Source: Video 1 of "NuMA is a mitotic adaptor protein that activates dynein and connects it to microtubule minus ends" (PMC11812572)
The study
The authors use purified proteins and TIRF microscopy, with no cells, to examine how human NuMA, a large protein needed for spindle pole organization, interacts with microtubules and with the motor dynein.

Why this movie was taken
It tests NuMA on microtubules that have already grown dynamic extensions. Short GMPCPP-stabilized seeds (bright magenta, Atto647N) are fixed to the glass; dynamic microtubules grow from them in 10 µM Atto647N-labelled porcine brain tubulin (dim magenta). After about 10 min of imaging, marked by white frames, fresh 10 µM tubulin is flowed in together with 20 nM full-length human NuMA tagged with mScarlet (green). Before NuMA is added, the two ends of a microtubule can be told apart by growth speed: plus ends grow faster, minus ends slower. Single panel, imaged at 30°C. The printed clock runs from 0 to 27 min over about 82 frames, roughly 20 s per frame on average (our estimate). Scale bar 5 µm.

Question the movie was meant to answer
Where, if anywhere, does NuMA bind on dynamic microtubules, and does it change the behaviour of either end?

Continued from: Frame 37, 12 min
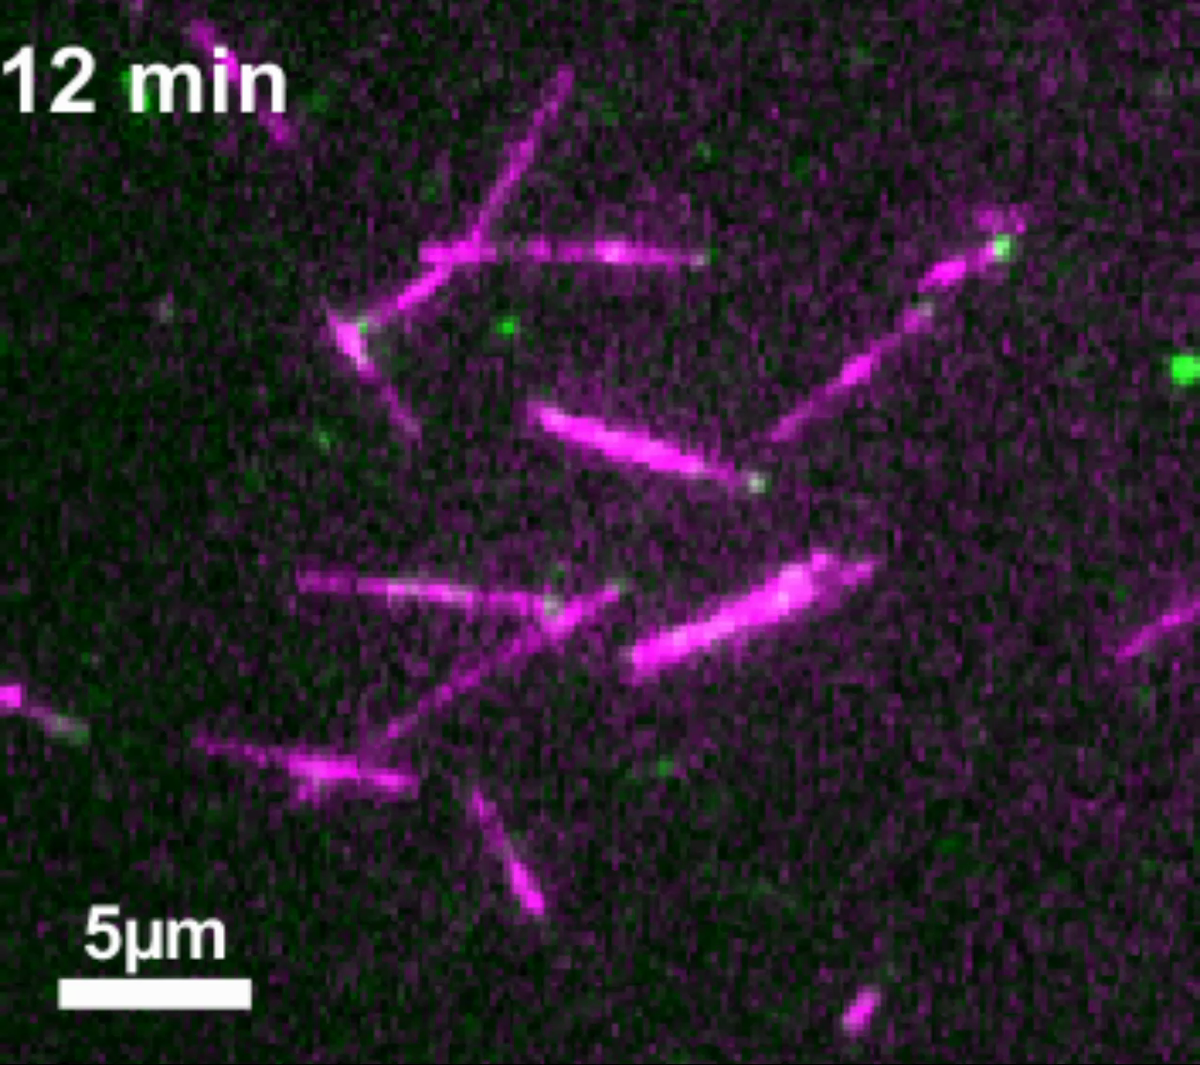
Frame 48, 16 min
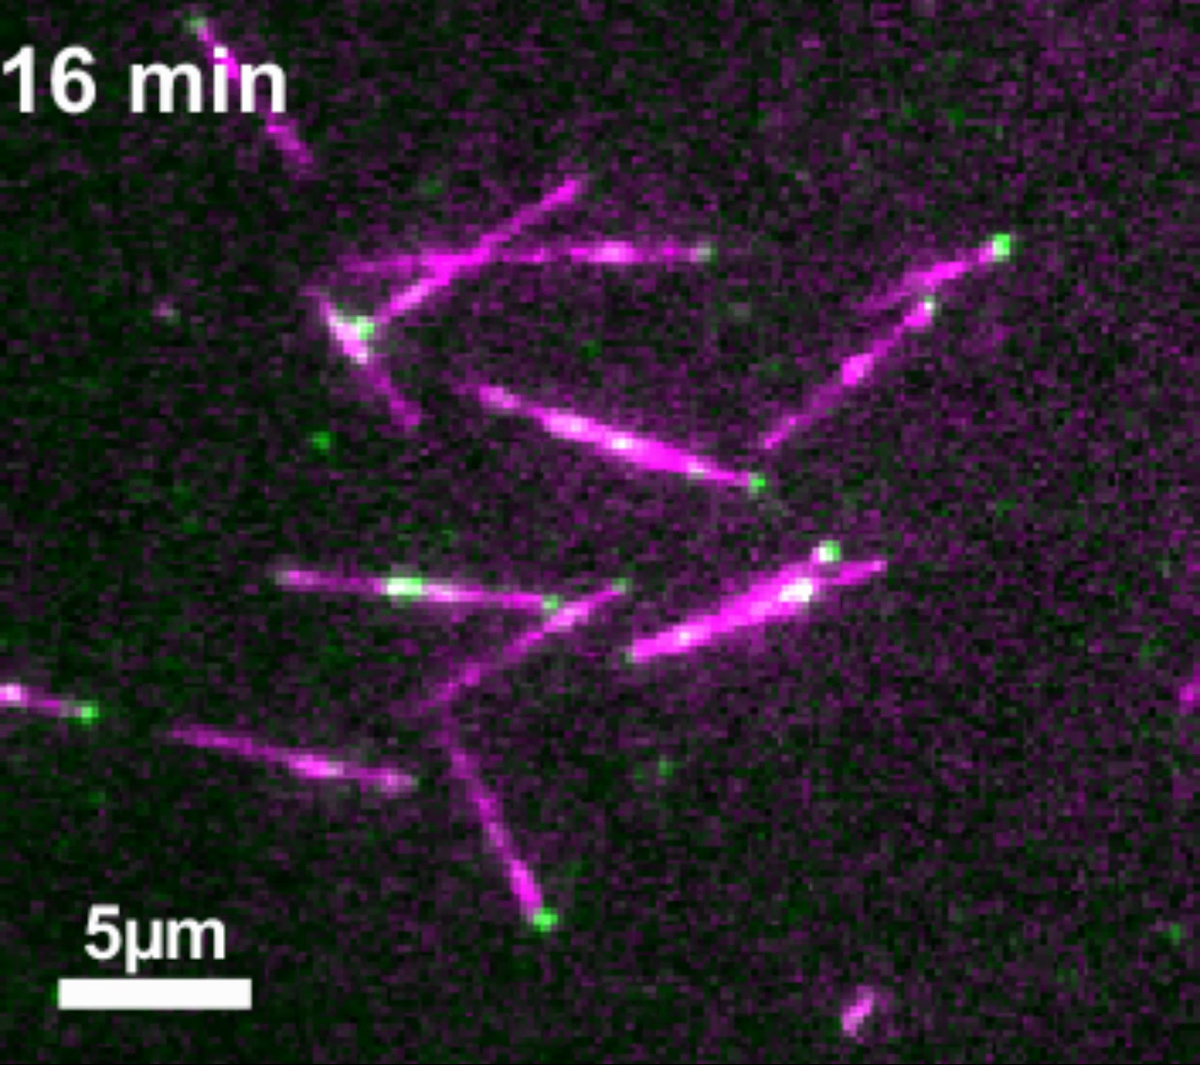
NuMA is now firmly established at one end of nearly every microtubule, and those ends have essentially stopped moving. The foci seen at 12 min brighten, and new ones appear on the steep lower microtubule, on a bundle member and on the upper-left corner microtubule. On the right, the two touching microtubules each carry one focus at the same-facing end.

NuMA-marked ends neither grow nor shrink measurably over four minutes. The central seed's right end, for example, previously gained about 0.25 µm/min and should have added roughly 1 µm. The upper end of the steep left microtubule, slower than its partner for most of the baseline, is the exception: NuMA lies on its seed but not at the tip, and it extends by over 1 µm. So minus-end growth probably remains possible in this solution, and the arrest goes with NuMA at the tip itself. Opposite ends remain dynamic: the central, upper horizontal and steep lower microtubules each add about 2 µm there, while the upper-left one, bent where it crosses its neighbour, straightens and loses about 3 µm. This selective arrest suggests that NuMA caps minus ends, probably blocking tubulin exchange. Plus-end regrowth favours a transient flow disturbance as the cause of the earlier shortening.

NuMA also builds up in a bright patch on the mid-left seed and in weaker spots on other seeds, so end preference is strong but not exclusive.

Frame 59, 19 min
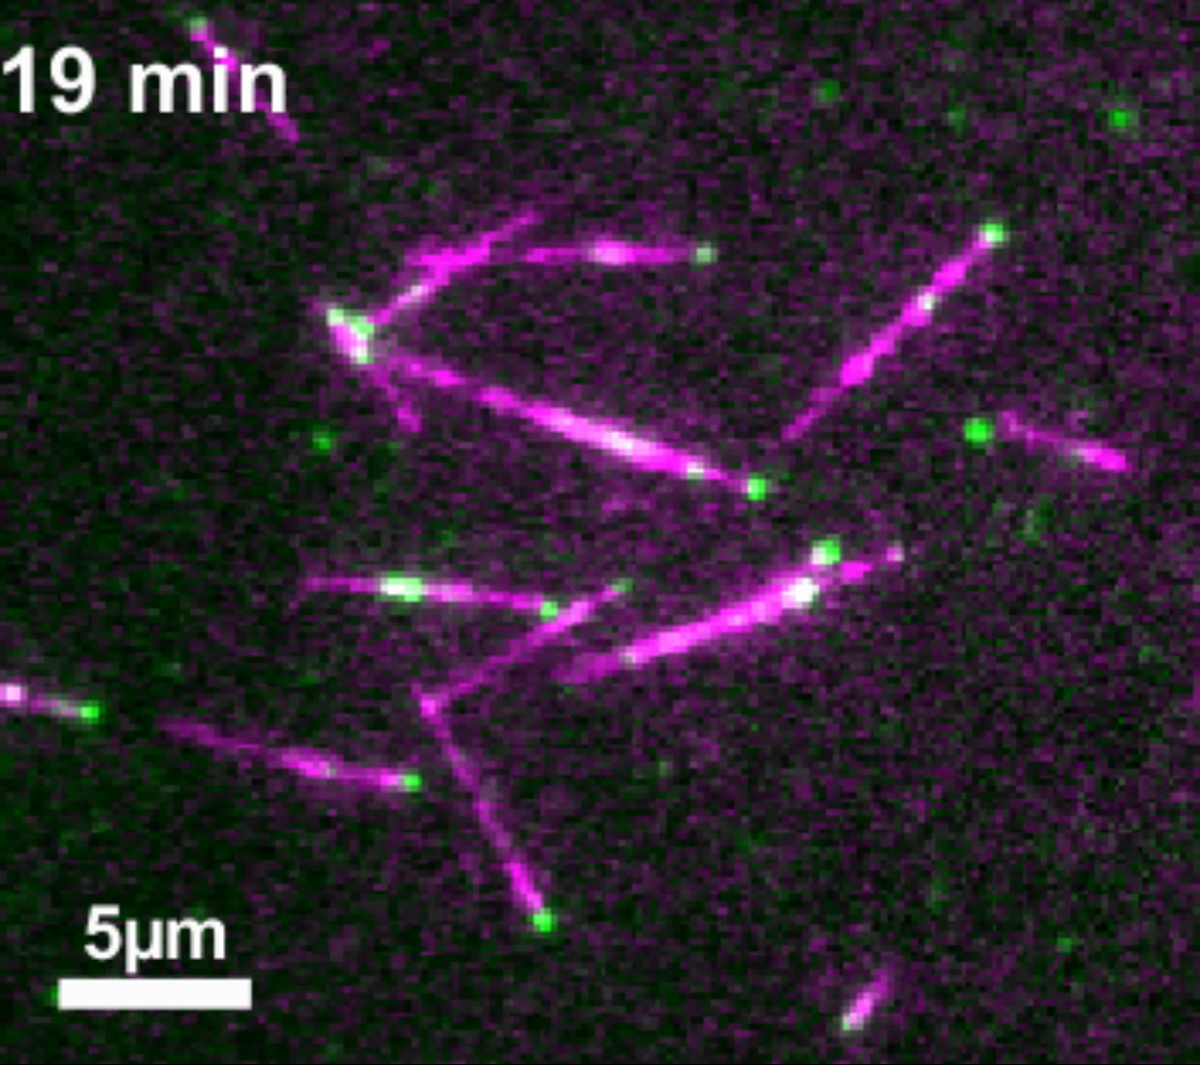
NuMA-marked ends stay static while the opposite ends keep switching between growth and collapse, which strengthens the case for a minus-end cap. The central microtubule's focus holds its place while its far end adds about 2 µm, and the bundle's opposite extension gains a similar length. A clear NuMA focus now also sits on the right end of the lower-left microtubule. The unmarked upper extension of the steep left microtubule reaches about 1.5 µm, then vanishes within one frame near 17 min; NuMA marks the seed end left behind, and no new extension is clear there afterwards, as capping would predict.

Late in the interval, the free ends of the two crossing upper microtubules collapse by about 2.5 and 3 µm within a frame or two, the diagonal one after growing nearly 2 µm, and the mid-left one loses about 2 µm. So NuMA at one end does not prevent catastrophe at the other.

A loosely held microtubule enters on the right and swings through several orientations with its NuMA focus staying at the same end, beyond a dim extension. NuMA is therefore attached to the microtubule, not the glass, and can hold an end away from the seed. The two right-hand microtubules now align, each keeping its focus; crosslinking is possible, but simple pivoting would suffice.

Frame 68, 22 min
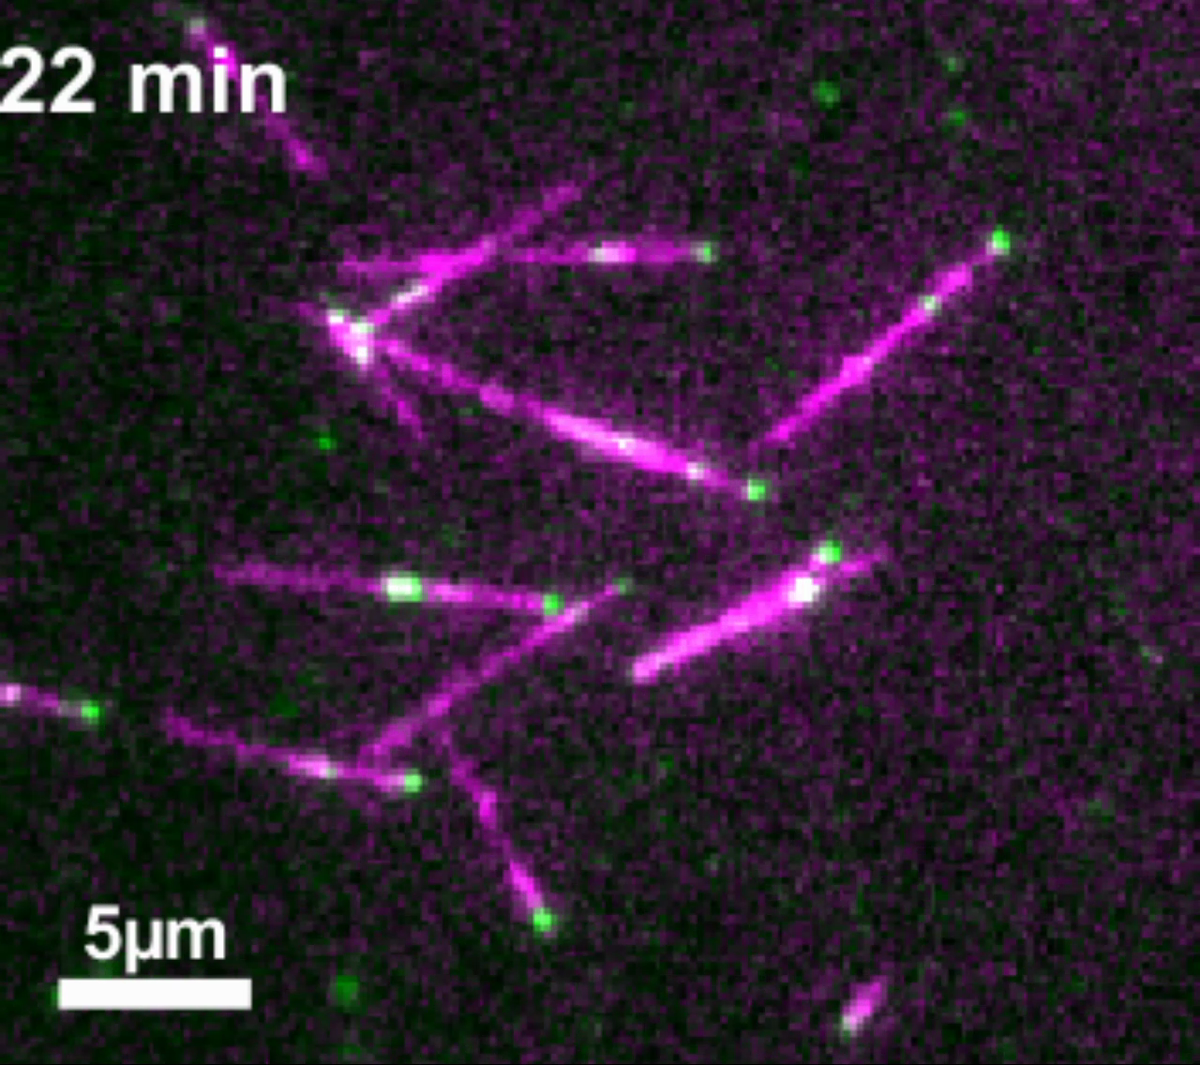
NuMA continues to hold one end of each microtubule still, while tubulin keeps exchanging at the other. The mid-left microtubule gains a little over 2 µm at its unmarked end, the upper horizontal one and its diagonal neighbour about 1.7 µm each, and the descending diagonal one about 2 µm, so plus-end growth remains roughly 0.5-0.8 µm/min. Their NuMA foci barely move.

The bundle's lower-left extension first grows by about 1 µm, then loses nearly 3 µm and stops at the bright lattice, as expected if GMPCPP halts depolymerization. The steep lower microtubule also loses over 1 µm early, then partly regrows. NuMA at one end therefore still does not suppress catastrophe at the other.

A loose microtubule brings its NuMA-marked end beside the bundle's focus; one frame later, a similar one sits beside the central microtubule's focus, then is gone. These meetings show no lasting end-to-end crosslinking here. A second loose microtubule is visible simultaneously, so the earlier "swinging" filament may have been several.

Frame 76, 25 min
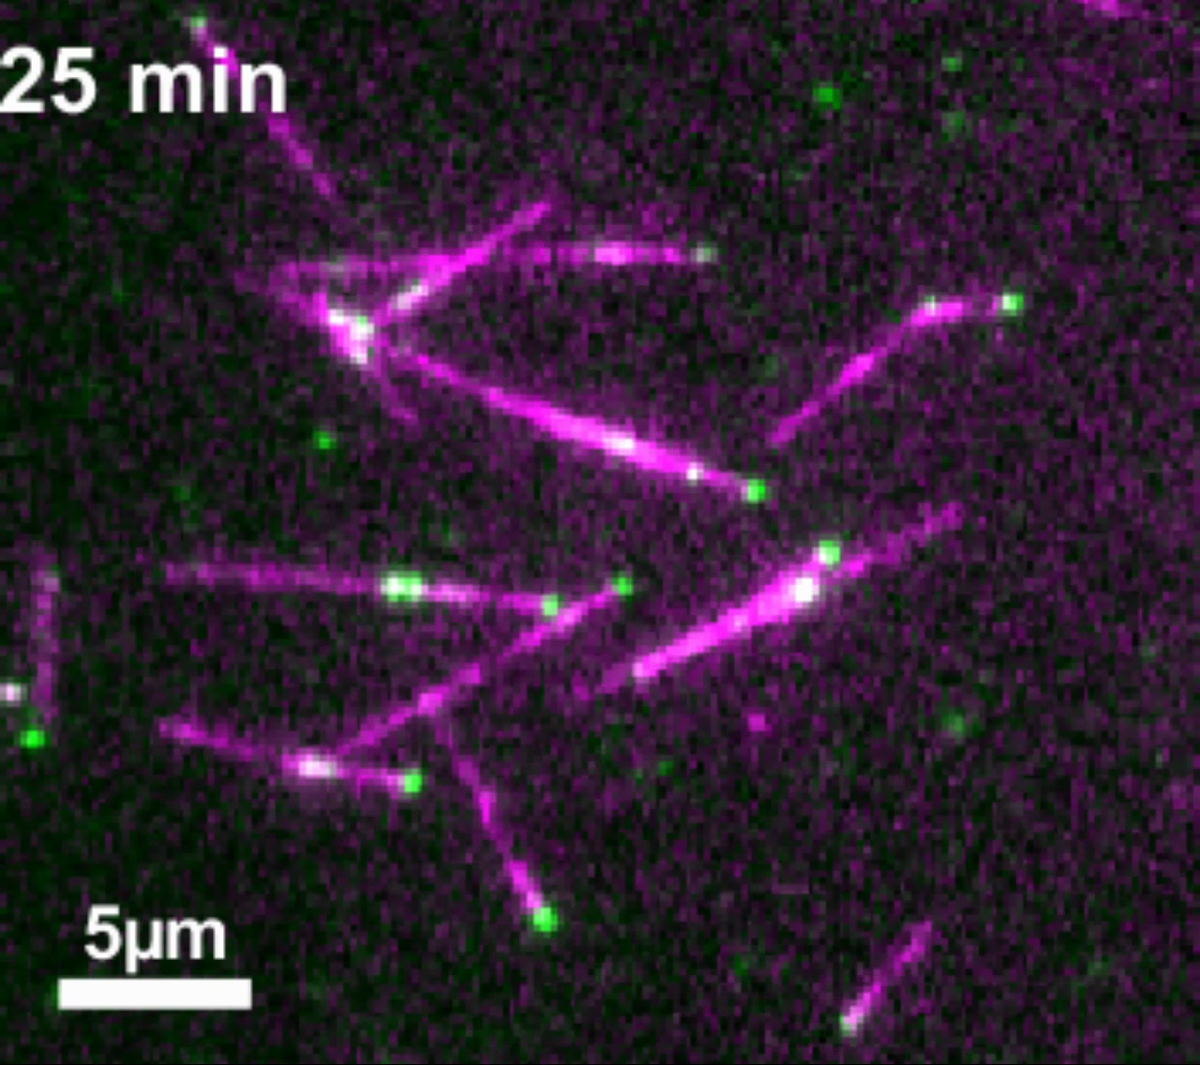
NuMA-capped ends remain arrested while tubulin adds at the opposite ends. The short lower-right microtubule lengthens by nearly 2 µm away from its fixed NuMA focus, and the mid-left and upper horizontal ones gain about 1.3-1.5 µm. The upper diagonal neighbour loses nearly 2 µm, mostly within a frame, and the lower-left one about 1.5 µm, so the free ends still undergo catastrophe.

The bundle grows past its NuMA foci, by over 2 µm, and also lengthens from its other end. Rather than showing failed capping, this probably reflects members of opposite polarity, with one plus end growing past a neighbour's capped minus end. The same side already grew at a plus-end rate, about 0.7 µm/min, before NuMA, and its rate now is similar or slightly higher, which makes an uncapped minus end unlikely.

The plus end of the lower of the two right-hand microtubules meets the central NuMA focus for about two minutes, then parts, so no stable link forms. The upper one then swings its NuMA-marked end round, and the aligned pair bends sharply at the inner NuMA spot. That spot is the end focus of the lower microtubule, in place since NuMA arrived, so the bend is probably a hinge where two microtubules touch rather than a kink in one lattice. Whether NuMA helps hold that contact is unclear, since the two also touched before it was added.

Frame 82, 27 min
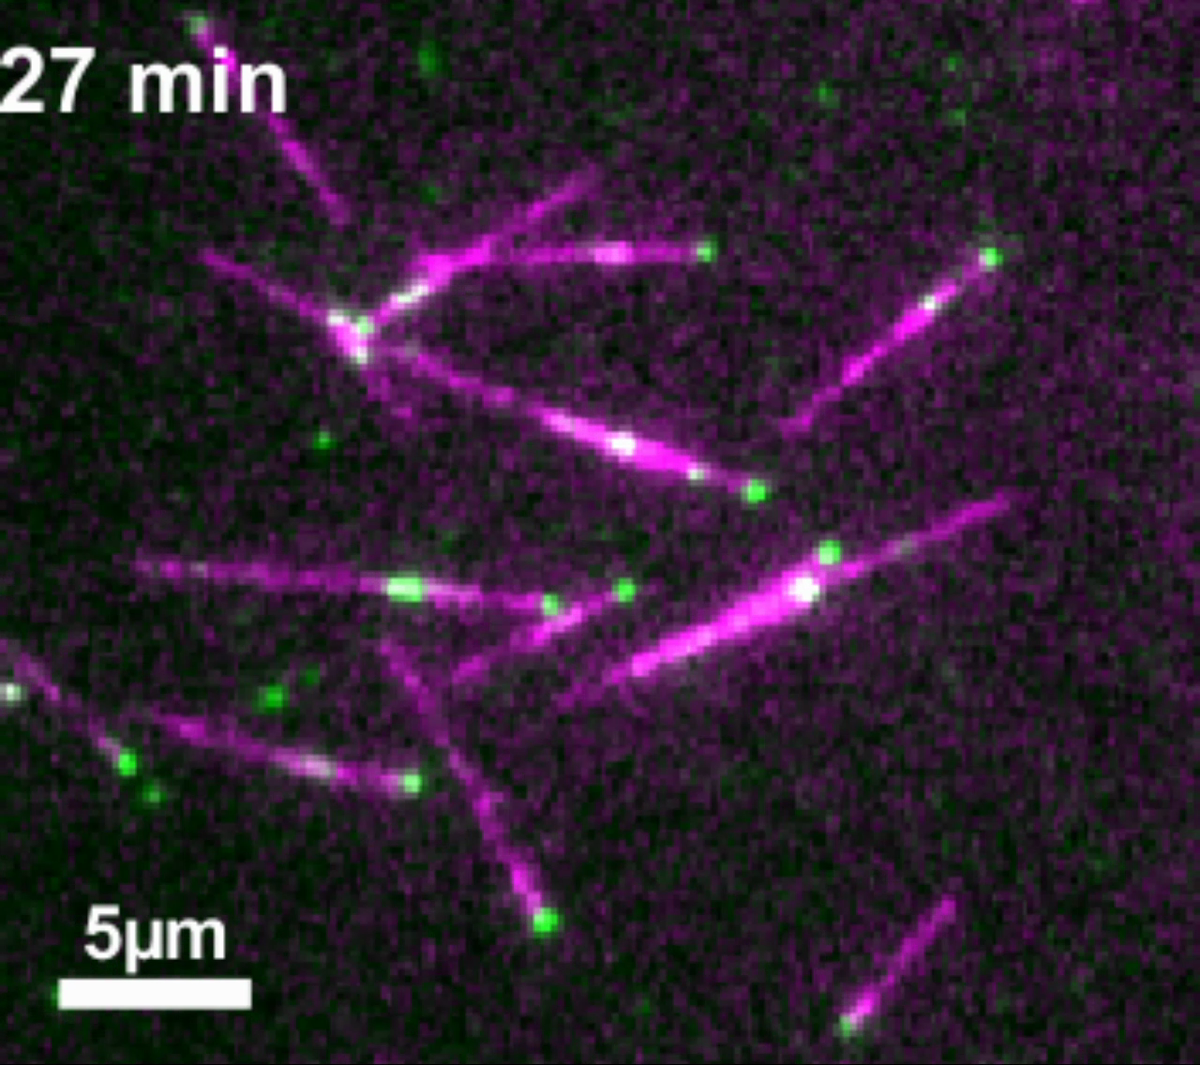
NuMA still stabilizes one end of each microtubule while the opposite end cycles between growth and catastrophe. The oblique filament below the mid-left microtubule loses about 3.5 µm of its plus-end extension within about two frames and then stalls where it meets the steep lower microtubule. The upper horizontal one drops a similar length late on, most of it within one frame; both keep their NuMA foci in place. Others grow: the steep lower microtubule gains about 2 µm away from its focus, the central one extends more than 1.5 µm further, now well past the steep left seed that it crosses, and the bundle, upper diagonal and mid-left ones gain about 1 µm. Plus-end growth and catastrophe therefore both continue with NuMA present.

The bent right-hand pair realigns within about a minute with both NuMA foci retained, so the bend was reversible pivoting at their contact and nothing broke; the lower member's plus end shortens by about 1 µm meanwhile. A loose microtubule at far left swings through a wide angle with NuMA still on its end.

Overall, the movie supports NuMA as a minus-end cap acting without dynein, alongside less regular binding on seeds and lattice; how it blocks tubulin exchange remains unresolved here.

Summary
Purified tubulin adds to both ends of GMPCPP seeds. Each extension survives only while it keeps a GTP-rich cap, and losing the cap triggers collapse toward the seed. From 0 to 10 min, without NuMA, the two ends of a microtubule behaved independently. Faster ends, probably plus ends, mostly grew at 0.5-0.9 µm/min, and slower ends near 0.15-0.35 µm/min, although the upper end of the steep left microtubule was briefly faster. Both kinds shrank at times.

NuMA appeared as faint foci at 12 min, mostly on slower ends, while several plus-end extensions shortened around the solution exchange. By 16-19 min, brighter foci marked one end of nearly every microtubule, and the marked ends of anchored microtubules stayed within about 0.2 µm through 27 min. One probable minus end, the upper end of the steep left microtubule, had no NuMA at its tip; it grew by about 1.5 µm, collapsed near 17 min and then stayed short with NuMA at the seed end. The opposite ends kept growing, mostly at 0.4-0.8 µm/min, and collapsing. NuMA also settled on seeds, mostly weakly, though the mid-left patch and an inner bundle spot became as bright as any end. Loose microtubules carried their foci as they swung, so this NuMA is attached to the microtubule rather than to the glass.

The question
NuMA binds mainly at minus ends and arrests them without dynein; plus ends remain dynamic. The movie answers this clearly for end preference and minus-end arrest. Compare growth at both ends of the central seed from 0 to 6 min, the first foci at 12 min, and the fixed foci at 19 and 27 min beside changing opposite ends. In an independent study, a C-terminal NuMA fragment likewise almost stopped minus-end growth with little or no effect on plus ends (PMC11623564).

It answers only partly for plus ends: typical growth was about 0.7 µm/min before and 0.6 after, with overlapping ranges, so flow, tubulin supply, measurement error and a weak NuMA effect are not separated. Binding is not exclusive, since inner spots persist. The bundle grows past its foci, probably by a plus end, because the same side grew fast before NuMA. The mechanism of arrest is not shown.

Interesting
1. NuMA holds both seed ends and dynamic extensions. The central focus stays about 2 µm beyond the original seed end, while the steep lower microtubule's focus sits at its seed. NuMA may recognise exposed α-tubulin whatever the lattice nucleotide. Moderately sure; the authors' ablation movie also shows foci forming near fresh cuts in dynamic lattice. Test: compare binding on GMPCPP and GDP minus ends, and dilute tubulin to see whether capped GDP ends resist shrinkage.

2. Inner NuMA spots keep their positions. The one on the right-hand pair that bent at 25 min is the end focus of one microtubule lying against the other, so some inner spots are ends of overlapping microtubules. The mid-left patch has no such visible end and could mark a lattice defect, joint or hidden minus end. Confident for the pair, unsure for the patch. Test: electron microscopy of the same filaments, or deliberately end-joined two-colour seeds.

3. Most end foci brighten from 12 to 19 min and then persist, suggesting that several NuMA molecules gather and turn over slowly. Replacement of exchanging molecules would look the same. Moderately sure of accumulation, unsure of turnover. Test: photobleaching recovery, washout, single-molecule counting and clustering-deficient mutants.

